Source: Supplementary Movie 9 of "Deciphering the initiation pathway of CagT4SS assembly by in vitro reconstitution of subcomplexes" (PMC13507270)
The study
The authors purify recombinant Helicobacter pylori proteins CagX, CagY and CagM, parts of the Cag type IV secretion system, and study how they come together in vitro using electron microscopy, hydrogen-deuterium exchange and high-speed atomic force microscopy (HS-AFM).

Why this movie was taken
It belongs to a set in which wild-type or mutant CagM is added to CagX rings. Here the mutant is CagM-DEK (D183E/E184K/E185K, changes in a charged stretch upstream of the C-terminal domain). CagX (3.33 µM) was first immobilized on APTES-treated mica, then 571 nM CagM-DEK was added in buffer. There are no cells and no fluorescent labels: colour shows height, dark low and white high, with a bar in nm at right whose range differs between the first and last frames (top value 5.6, then 6.3 nm). Single panel. Scan speed 0.15 s/frame, intermittent (1 frame on, 5 off) to limit disturbance by the tip. Printed clock 0 to 45 s; whether 0 s is the moment of addition is not stated. Scale bar 15 nm.

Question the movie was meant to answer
What happens at and around a CagX ring over time when CagM-DEK is present?

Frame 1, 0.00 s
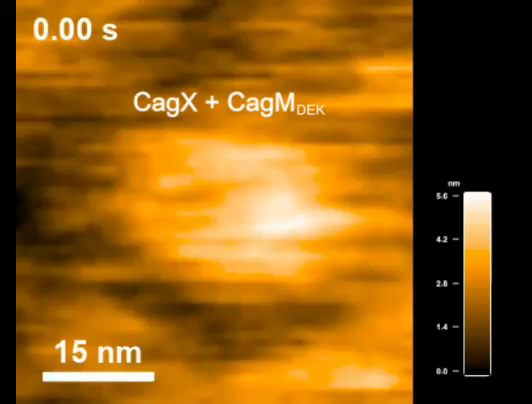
The Cag type IV secretion system is the envelope-spanning machine that *H. pylori* uses to deliver CagA into gastric epithelial cells. From earlier work, CagX and CagY are VirB9- and VirB10-like proteins that contribute to its ring-shaped core, while CagM is a species-specific component of the outer-membrane part. Here CagX is held on mica without membrane or the other Cag partners, so the test is what CagM can do to a CagX ring by itself. The DEK substitutions reverse a short charge pattern, two acidic residues becoming lysine and one lysine becoming glutamate. If that stretch makes salt bridges with CagX or between CagM copies, recruitment or growth around the ring should be altered.

At the start, the CagX assembly sits as one compact but uneven mass, roughly 20 to 30 nm across. One side rises to about 5 nm or more, while the rest of the body stands nearer 3.5 to 4.5 nm. No central opening or separate subunits are resolved, so its ring form comes from the preparation rather than this image. The tall side could be a tilted ring, loosely held CagX or already bound CagM-DEK; height alone cannot tell these apart. Lower patches of material nearby are probably separate adsorbed protein.

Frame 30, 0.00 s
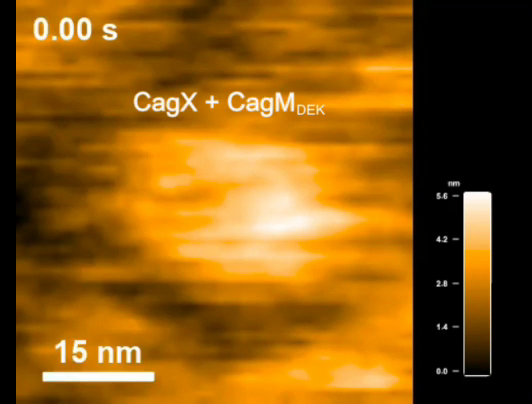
The CagX assembly has not been sampled again yet: the clock still reads 0.00 s and every height feature is the same, from the tall side at about 5 nm to the lower shoulders and the separate patch of protein nearby. This is one scan held on display, so the lack of change does not show that the ring is stable or that CagM-DEK fails to bind. Even a freely exchanging protein would look fixed here.

The starting state therefore stands as described: one uneven CagX mass with no resolved opening, and no way yet to say whether its tall side includes CagM-DEK. Only later scans can separate the possibilities. Bound mutant CagM would probably appear as added height or material at the ring edge that persists from scan to scan, whereas weak contacts would come and go.

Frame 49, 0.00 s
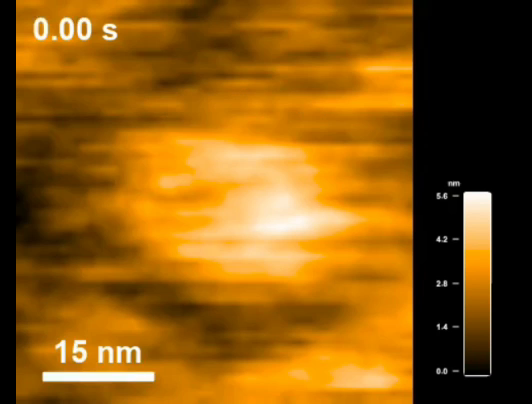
The CagX assembly has still been sampled only once. The clock remains at 0.00 s and its tall side, lower shoulders and side recess are identical, so nothing can yet be said about CagM-DEK binding, exchange or ring stability.

The one gain is a fuller baseline. With the title gone, the surface bordering one edge of the assembly is exposed, standing only about 2 to 3 nm on the height scale, below the CagX mass and with no separate tall particle. No large CagM-DEK cluster is therefore resolved on that flank in this scan, though a thin or rapidly moving layer of protein could go undetected. If material rising to 4 nm or more later appears there and persists, it would be a real addition or a shift of the assembly, rather than something hidden from the start.

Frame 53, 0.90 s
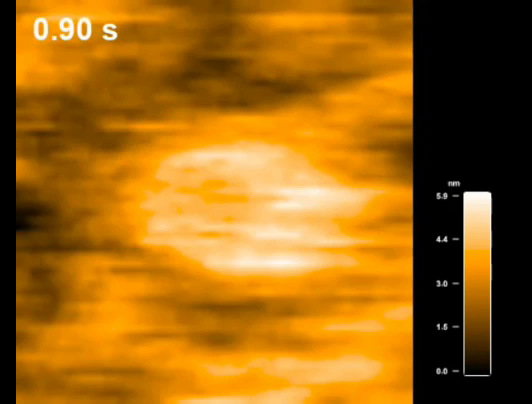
The CagX assembly now gives its first ring-like profile, a smoother arc around a shallow, irregular dip, but little protein has been added to make it. The low side reads above about 4 nm where it read nearer 3.5 nm, yet the surface around the assembly also reads 0.5 to 0.7 nm higher, so nearly all of that rise is baseline offset. The former recess has filled by no more than a few tenths of a nanometre, and the dip is equally shallow, so this hints at a ring rather than showing an open pore.

The clearer change is on the tall side. Its single peak has lost roughly 0.7 nm relative to the surroundings and given way to several high areas at 5 to 5.5 nm. A tilted CagX ring settling flatter, or a flexible one spreading its raised part, could do this within 0.9 s; loss or sliding of a bound molecule is also possible. No discrete CagM-DEK particle is seen docking. Nearby adsorbed protein covers more area too, without clearly joining the ring. One new scan cannot separate binding from fluctuation.

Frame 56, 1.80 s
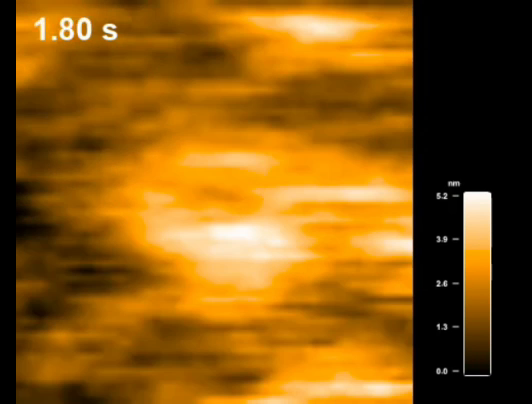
The CagX assembly keeps most of its arc, while its tallest part shifts. The upper arc has dropped to about 3.3 to 4 nm and survives as a thin ridge, but the surrounding surface has fallen by nearly as much, 0.8 to 1 nm. Measured above that surface, the low side is unchanged and the upper arc has lost only a few tenths of a nanometre. The arc therefore looks lower without having come apart, and nothing shows CagM-DEK leaving it.

The real reshaping is that the tallest part, about 5 nm, now lies on the lower side of the dip. The dip stays in roughly the same place, about 1 nm below the thin ridge and nearer 2 nm below the tall side, but only about 0.3 nm below its lowest border. Subunits of unequal height or a tilted ring could produce that profile, so a true cavity is not yet shown.

Two protein particles near 5 nm have appeared, one well clear of the assembly and one off its flank, with streaky material between the latter and the ring. They could be CagM-DEK arriving, or loose CagX. The streaks probably reflect protein moving while it is scanned, and no stable attachment is shown. A flexible or tilting CagX ring with transient neighbours fits best so far.

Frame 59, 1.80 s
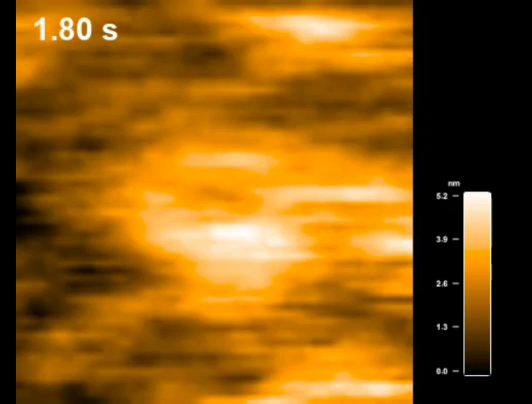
The CagX assembly has not been sampled again: the clock still reads 1.80 s, and the ring, its dip and the neighbouring protein are unchanged. This held scan therefore says nothing about how long the two nearby particles stay, or whether CagM-DEK binds.

If the flanking particle is CagM-DEK held at the ring edge, it should still be beside the assembly in the next independent scan; a passing or loosely adsorbed molecule would probably have moved or gone.

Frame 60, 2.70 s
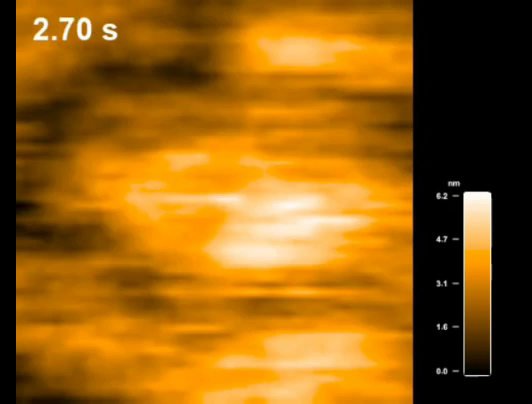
The CagX assembly has redistributed its height again. The tallest protein, at about 5 to 6 nm, now forms a broad block on the flank where the separate particle lay, while the opposite flank stands near 4 nm. The surroundings also read somewhat higher, so the peak value partly reflects baseline, but the lateral shift does not.

The flanking particle is no longer separate, so it fails the persistence test as a distinct attachment. It may have left, or it may be CagM-DEK or loose CagX that merged into the new block; docking itself was not captured. A tilting or deforming ring would look similar, and is probably at least part of the answer because height was lost on the far side. A thin ridge now crosses the former dip, further weakening its reading as a fixed ring cavity.

The more distant protein patches have changed position or shape in different directions, which uniform stage drift cannot explain. Mobile, weakly held protein fits better than a stable CagM-DEK coat so far.

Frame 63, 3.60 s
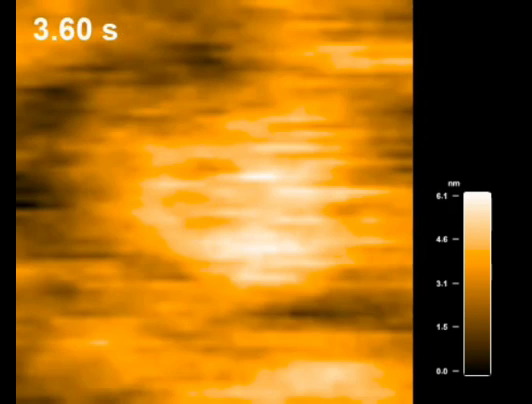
The CagX assembly has broadened into a rounder mass, with more protein standing above about 4.3 nm. Its low flank keeps its height, near 4.5 nm, but the rim on either side of it has risen by roughly 0.3 to 0.5 nm, so the flank rejoins the tall side as a continuous curved border. Peaks still reach 5 to 6 nm but have spread back toward the centre, and height was lost at the outer end of the former block. The surroundings read only about 0.2 nm higher, so a baseline offset does not explain the broadening.

Tilt alone, which I favoured earlier, should trade height between sides, so the larger tall area fits less well. A loosened ring spreading out, or extra CagM-DEK or stray CagX on it, is possible. Streaks along one edge suggest protein moving during the scan, but no docking is seen. The enclosed hollows are only a few tenths of a nanometre deep and broken by ridges, so no pore is resolved. The upper arc seen at 0.90 s had faded by 2.70 s before this return, so the closed border must persist before it counts as growth.

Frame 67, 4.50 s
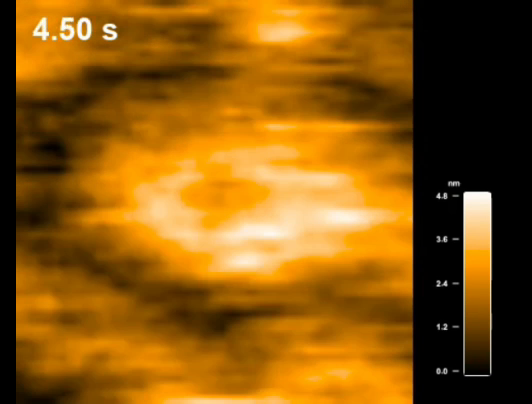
The CagX assembly now looks most like a ring. Its low-flank border has lasted a second scan and, with the far arc and tall side, almost encircles a single off-centre hollow where ridges had separated several. The hollow lies about 1 nm below most of the rim and nearer 2 nm below the tallest protein, but only about 0.5 nm below the lowest stretch of border, and still well above the outside surface, so an open pore is not shown.

The flank border therefore passes the persistence test, but growth does not. The mass has lost high protein along its upper edge, shrinking from about 25 to 22 nm in that direction, although its tall side still tapers outward. Peaks read about 4.8 nm instead of 6, yet the surroundings also read about 1 nm lower, so much of that drop is probably baseline. A flexible CagX ring shedding or pulling in loose material fits better than a growing CagM-DEK layer, although some bound mutant could remain on the tall side.

Nearby protein patches again differ from the last scan, with none clearly joined to the rim, consistent with weak, mobile adsorption.

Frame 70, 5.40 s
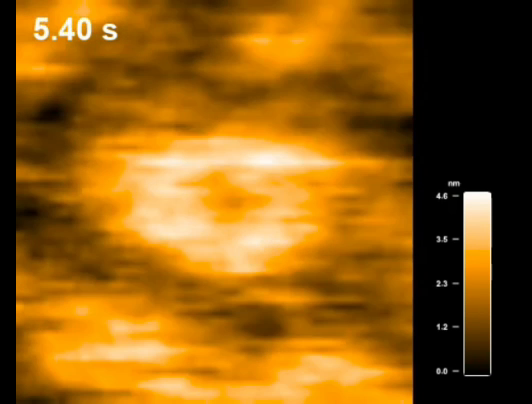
The CagX assembly has tightened into a more even ring, and its hollow has now lasted two independent scans, strengthening the case for a real ring cavity. The hollow is smaller and more central, about 1 nm or slightly more below most of the rim, but its floor still does not reach the lowest outside surface, so no open pore is shown.

The tall side that bulged beyond the hollow has lost its outer part, shortening the assembly by roughly a fifth, while the upper arc and low flank have thickened. This redistribution fits a flexible CagX ring rounding up, or loose protein leaving one side and settling on another, better than steady CagM-DEK growth. It also weakens my suggestion that mutant was stably held on the tall side. The highest point on the upper arc is a thin streak, probably protein moving during the scan.

Fresh protein patches of about 3.5 to 4 nm lie below the ring, separated by a lower gap. They could be CagM-DEK or stray CagX adsorbing to the mica, without visible attachment to the rim.

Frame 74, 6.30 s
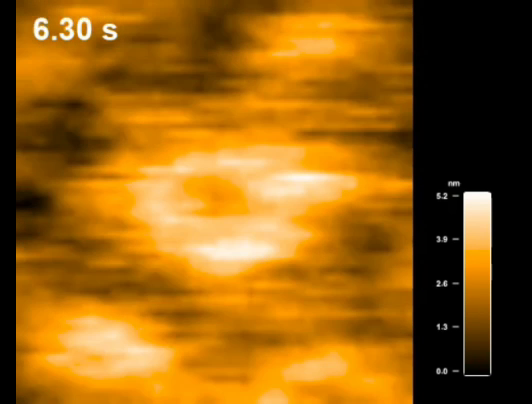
The CagX assembly has kept its hollow through a third independent scan, so a real ring cavity is now the better reading than chance gaps between subunits. The ring is still deformable: the hollow has moved off-centre and the rim has thickened on one flank. The upper arc has lost its tall streak but otherwise still stands near 4 to 4.4 nm, so that arc has not sunk. The hollow lies about 1 nm or more below most of the rim, but its floor still stands above much of the outside surface, so no open pore is resolved.

Two parts of the rim now reach about 5 nm, the lower arc and a projection on the thickened flank. The projection could be CagM-DEK docking, but with the upper arc's streak gone at the same time, a loose segment or bound protein shifting along the rim is equally plausible.

Away from the ring, streaky protein has gathered into a compact patch a little above 4 nm, still separated by lower surface. It is probably CagM-DEK or stray CagX clustering on mica, not ring growth.

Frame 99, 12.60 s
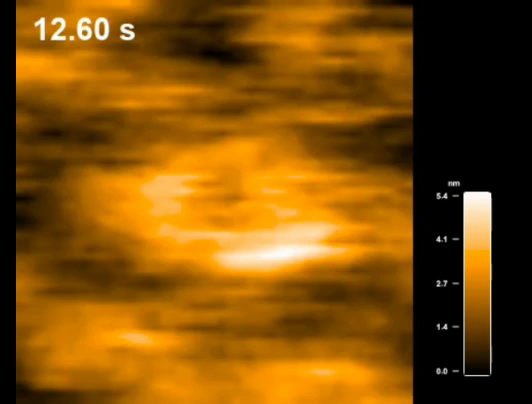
The CagX ring has kept its cavity for another 6 s but not its even rim. It first rounded into its clearest rings so far, at 8.10 and 9.00 s. Its hollow then narrowed at 10.80 s and, at 11.70 s, widened again with one flank sinking, so that the ring looked like a letter C. By 12.60 s that flank is back, near 4 nm, but the upper arc has sunk by about 0.8 nm, to roughly 3.3 nm, while the opposite arc peaks at about 5.4 nm. Low segments that appear in different places on successive scans fit a flexible or rocking ring; growth through CagM-DEK would not do this.

The projection I considered possible docking was gone within 0.9 s. A particle appeared beside the ring near 9 s, followed by a streak running out from the rim that did not last, so this was at most a brief contact, or protein dragged by the tip. The lower arc is the tallest part of the rim in most of these scans, and could hold mutant or be raised CagX.

The separate patch shrank, re-formed to about 4.5 to 5 nm by 11.70 s and has now mostly flattened in place. My clustering reading therefore fits only as reversible adsorption, probably of weakly held protein.

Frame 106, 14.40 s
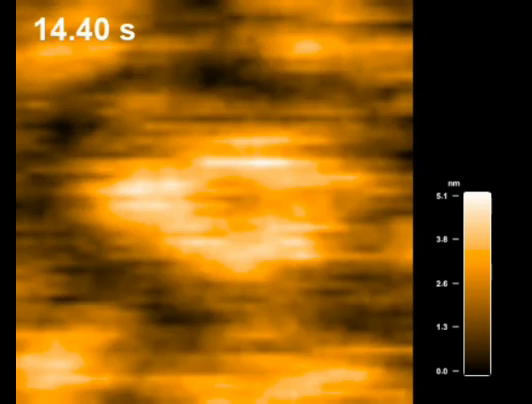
The CagX ring recovers its sunken upper arc over two scans, so the sinking at 12.60 s was reversible flexing or tilting, not lasting subunit loss. At 13.50 s the arc has regained only a few tenths of a nanometre, but the rim already closes almost completely around a hollow about 1 nm deep; much of the brighter look comes from a narrower height range. By 14.40 s the arc stands about 1 nm higher above the surroundings than at 12.60 s, carrying a thin streak near 5 nm that is probably protein moving under the tip. One flank stays the lowest part of the rim, near 3.5 nm in both scans, rather than newly sinking.

The tall lower arc has fallen from about 5.4 to 4 nm as the opposite flank has thickened and risen to about 5 nm. This trade of height across a nearly fixed hollow favours rocking, and weakens my idea that CagM-DEK sat stably on that arc. Mutant exchanging along the rim remains possible, but no docking is visible.

The flattened patch away from the ring re-forms farther out, at about 4 nm, while the ring stays put, again consistent with mobile, weakly adsorbed protein.

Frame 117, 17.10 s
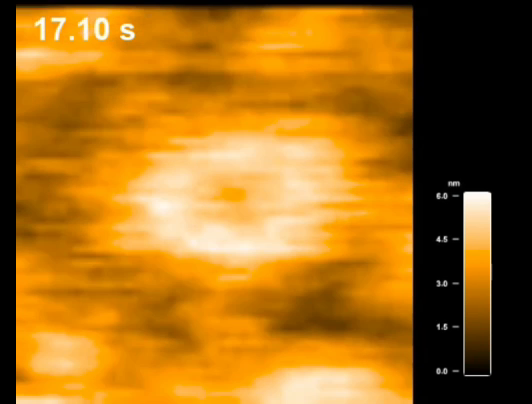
The CagX ring becomes more even. Its lowest flank gains only a little by 15.30 s, then stands a few tenths of a nanometre higher at 16.20 and 17.10 s, level with much of the rim. The rim now stands near 5 to 5.5 nm all round, about 1 nm or more above a small central hollow that still does not reach the outer surface.

This is probably the ring settling flatter on the mica, with its subunits averaging into a smooth wall. CagM-DEK filling in the rim and narrowing the hollow is possible, but the outer footprint has not grown, and the surroundings also read about 1 nm higher, which accounts for most of the apparent rise. The tall streak across the lower rim at 15.30 s did not last, so it gives no evidence of stable docking.

Away from the ring, one protein patch has gathered by 16.20 s and stands near 5 to 5.5 nm at 17.10 s, part of which is the same baseline shift. CagM-DEK or stray CagX may be clustering there, still separated from the rim.

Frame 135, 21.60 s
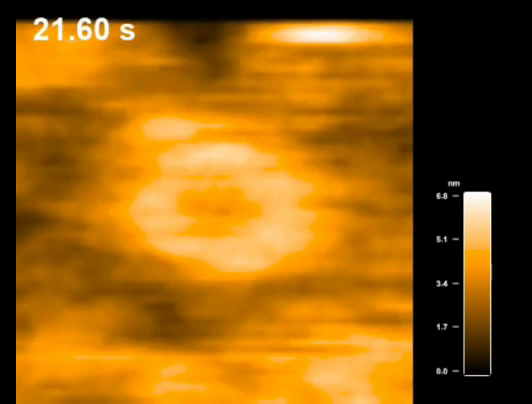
The CagX ring reopens its hollow, so the narrowing at 17.10 s was not lasting filling by CagM-DEK. A wide hollow appears at 18.90 s, nearly vanishes at 20.70 s as the ring reads as a filled mass, and is back by 21.60 s, about 1 nm below a fairly even rim near 5.3 nm. Subunits leaning inward and back, or loosely held protein moving over the cavity, could do this. The ring is also about 3 to 4 nm narrower than at 17.10 s along its long direction when measured above its surroundings, a swing within its usual range, so I would not infer subunit loss.

From 18.00 to 19.80 s one part of the lower rim rises from about 5.6 to 6.6 nm and ends in an outward streak, then levels by 21.60 s. It lies on the same arc that was tallest in most earlier scans. CagM-DEK returning to a favoured place is possible, but so is a thicker or looser CagX segment that the tip catches repeatedly.

A new particle, near 5.3 nm, now sits just outside the upper arc, across a narrow lower gap. It may be mutant approaching, but docking is not shown. The smaller distant patch has flattened and the larger has broken up, again favouring reversible adsorption over clustering.

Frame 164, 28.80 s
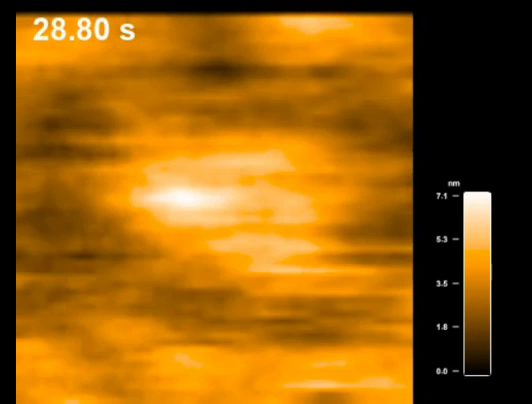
The CagX ring makes repeated but short-lived contact with protein at one site outside its upper arc. The particle waiting there at 21.60 s is continuous with the rim at 22.50 s, gone as a lobe by 23.40 s, builds again through 25.20 s to a pointed projection at 26.10 s, and is lost by 27.00 s. This could be CagM-DEK binding weakly at a favoured spot, or a loose CagX segment swinging out; the recurrence argues against random passers-by, but not for stable growth.

The cavity also keeps returning. It is obscured at 22.50 s, then deepens at 24.30 s to nearly 2 nm below most of the rim, and remains a hollow inside a thick wall through 27.90 s. By 28.80 s it has nearly disappeared and one flank peaks near 7 nm, while the lower rim has lost only about half a nanometre or less. Mutant sitting on that flank, a tilted ring or subunits lifted by the tip could all explain this. The ring's footprint above its surroundings is almost unchanged, so its shrunken look comes mainly from the rescaled height range and not from disassembly.

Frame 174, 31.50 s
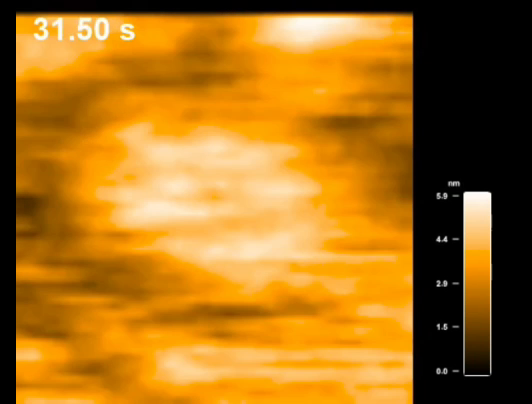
The CagX assembly stays without a clear cavity for four scans, from 28.80 to 31.50 s, its longest closure since the cavity first resolved. The central dip is never deeper than about 0.4 nm. Over the same time the flank that stood near 7 nm has dropped to about 5.8 nm by 29.70 s, which argues against CagM-DEK sitting firmly there. The lower rim changes by only a few tenths of a nanometre, so its apparent return owes more to the narrower height range than to protein rising.

Protein then becomes mobile on the opposite flank. A pointed projection at 29.70 s is followed at 30.60 s by a thin streak near 7 nm in about the same place. The rest of the rim looks broken and low there only because the streak widens the height range; most of it stands as high above the surroundings as before, or higher. By 31.50 s the projection is gone. This could be weakly held CagM-DEK or a CagX segment pulled by the tip, and a second contact site weakens my favoured-spot idea.

At 31.50 s the assembly is an even mass about 4.5 to 5.5 nm high. It looks broad, but above its surroundings it covers less area than at 30.60 s, so this is not growth. Leaning subunits or loose protein over the cavity would fit. A distant patch at the field edge persists and appears larger, without touching the ring.

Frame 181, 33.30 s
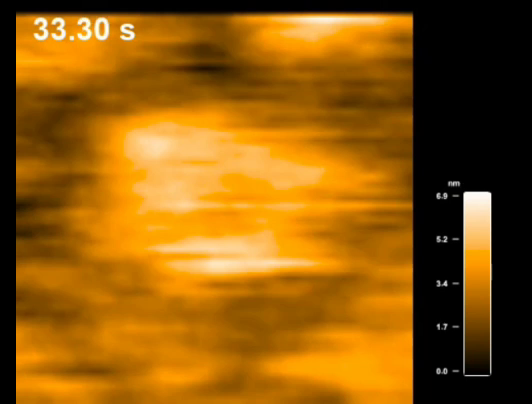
The CagX assembly reopens its cavity within 0.9 s, so the four-scan closure ending at 31.50 s was neither lasting CagM-DEK cover nor permanent flattening. At 32.40 s a small hollow about 1 nm deep lies where only a slight dip was visible before. The lower part of the assembly and the outer part of its upper arc have sunk, leaving one patch beyond a low gap and the smallest footprint so far.

By 33.30 s the sunken lower rim has risen fully, by more than 1 nm, its tallest part a thin streak near 6.5 nm. The upper arc and one flank rise with it into a thick block reaching about 6 nm, so the area standing well above the surroundings nearly doubles. The cavity is now only about 0.5 nm deep, and lowest toward one flank. Such a large swing in 0.9 s, on both sides at once, could be a flexible CagX ring lifting off the mica or being caught by the tip; CagM-DEK briefly covering part of the rim remains possible. The streak probably marks protein moving under the tip, not stable docking.

Away from the ring, the patch at the field edge persists but looks thinner, and the streaky protein below the ring has changed again, without joining it.

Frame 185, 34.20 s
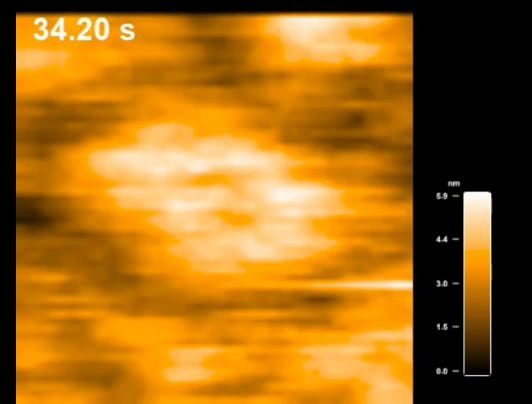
The CagX assembly gives up most of the height it gained 0.9 s earlier. Its lower rim falls by more than 1 nm and its upper block also sinks, so the area standing well above the surroundings returns to its usual size. CagM-DEK added stably at 33.30 s should have stayed; a ring that lifts and settles, or loose protein that comes and goes, fits better.

The weaker flank rises only slightly, by a few tenths of a nanometre, and looks much taller mainly because the height range is lower. The cavity is enclosed but split into two small hollows by a low bridge, with floors about 1 to 1.5 nm below much of the rim. The upper arc keeps a lobe near 5 nm, the remainder of the former block. The lobe could still be briefly bound mutant and must persist to count.

The tall streak on the lower rim is gone, again arguing against stable docking there. A new thin streak beyond the ring probably marks mobile protein or a tip disturbance, while the surrounding patches, including the thicker one at the field edge, remain separate.

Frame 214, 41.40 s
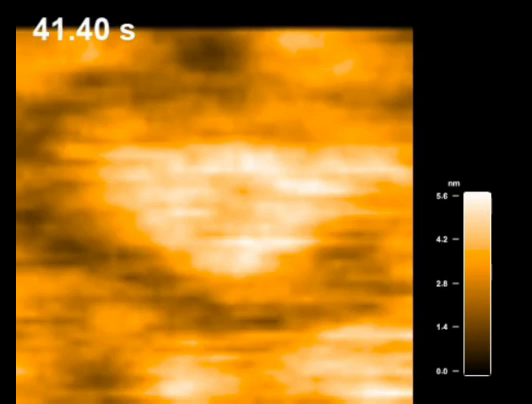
The CagX ring opens and closes its cavity several times. The hollow widens at 36.00 s, nearly disappears at 36.90 s, returns at 37.80 s, is faint at 38.70 s and open again at 39.60 and 40.50 s; only a pinhole is left at 41.40 s. Each earlier near-closure reversed within a scan, so the last is not yet CagM-DEK filling it. Leaning subunits or loose protein over the cavity remain likely. The spread-out look at the end comes from a lower height range, since the footprint above the surroundings is no larger than usual.

The lobe on the upper arc seen at 34.20 s is strongest at 36.00 and 40.50 s but sinks at 36.90 s and again at 41.40 s. It recurs rather than persists. It could be mutant rebinding one site, but the whole ring has become more triangular, so a distorted CagX rim is equally plausible.

On the opposite flank, a separate patch at 37.80 s is gone by 39.60 s; at 41.40 s protein about 4.5 to 5 nm high runs from the rim to the field edge. This probably reflects weak, mobile contact, with no docking seen. Patches below the ring have spread but stay separate.

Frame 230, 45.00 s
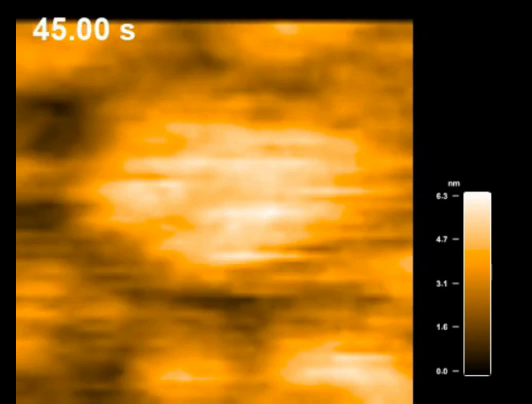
The CagX assembly ends without a clear cavity, after losing it step by step. A hollow about 0.6 nm deep is still present at 42.30 s, about 0.5 nm remains at 43.20 s, and by 44.10 and 45.00 s the centre is essentially level with its surroundings. The final filled state therefore covers only two scans, fewer than the closure of 28.80 to 31.50 s that reversed. Subunits leaning inward, CagM-DEK or loose CagX over the opening, or smearing by the tip would all look like this, and the movie stops before reversal can be tested.

Protein around the rim still exchanges or flexes. The extension toward the field edge drops by 42.30 s, a curved patch across a low gap appears there at 43.20 s, and both have lost their distinct shape by the end, while the flank next to them rises by about half a nanometre. The lower rim dips slightly at 44.10 s and is higher at 45.00 s. The triangular outline has rounded, favouring distortion over bound mutant for the upper-arc lobe.

Across 45 s, CagM-DEK builds no stable, growing layer around this ring. In the companion wild-type recording, by contrast, the assembly is about 40 nm or more across with an open central hole throughout. That fits weakened recruitment by the DEK mutant, although each movie follows only one ring.

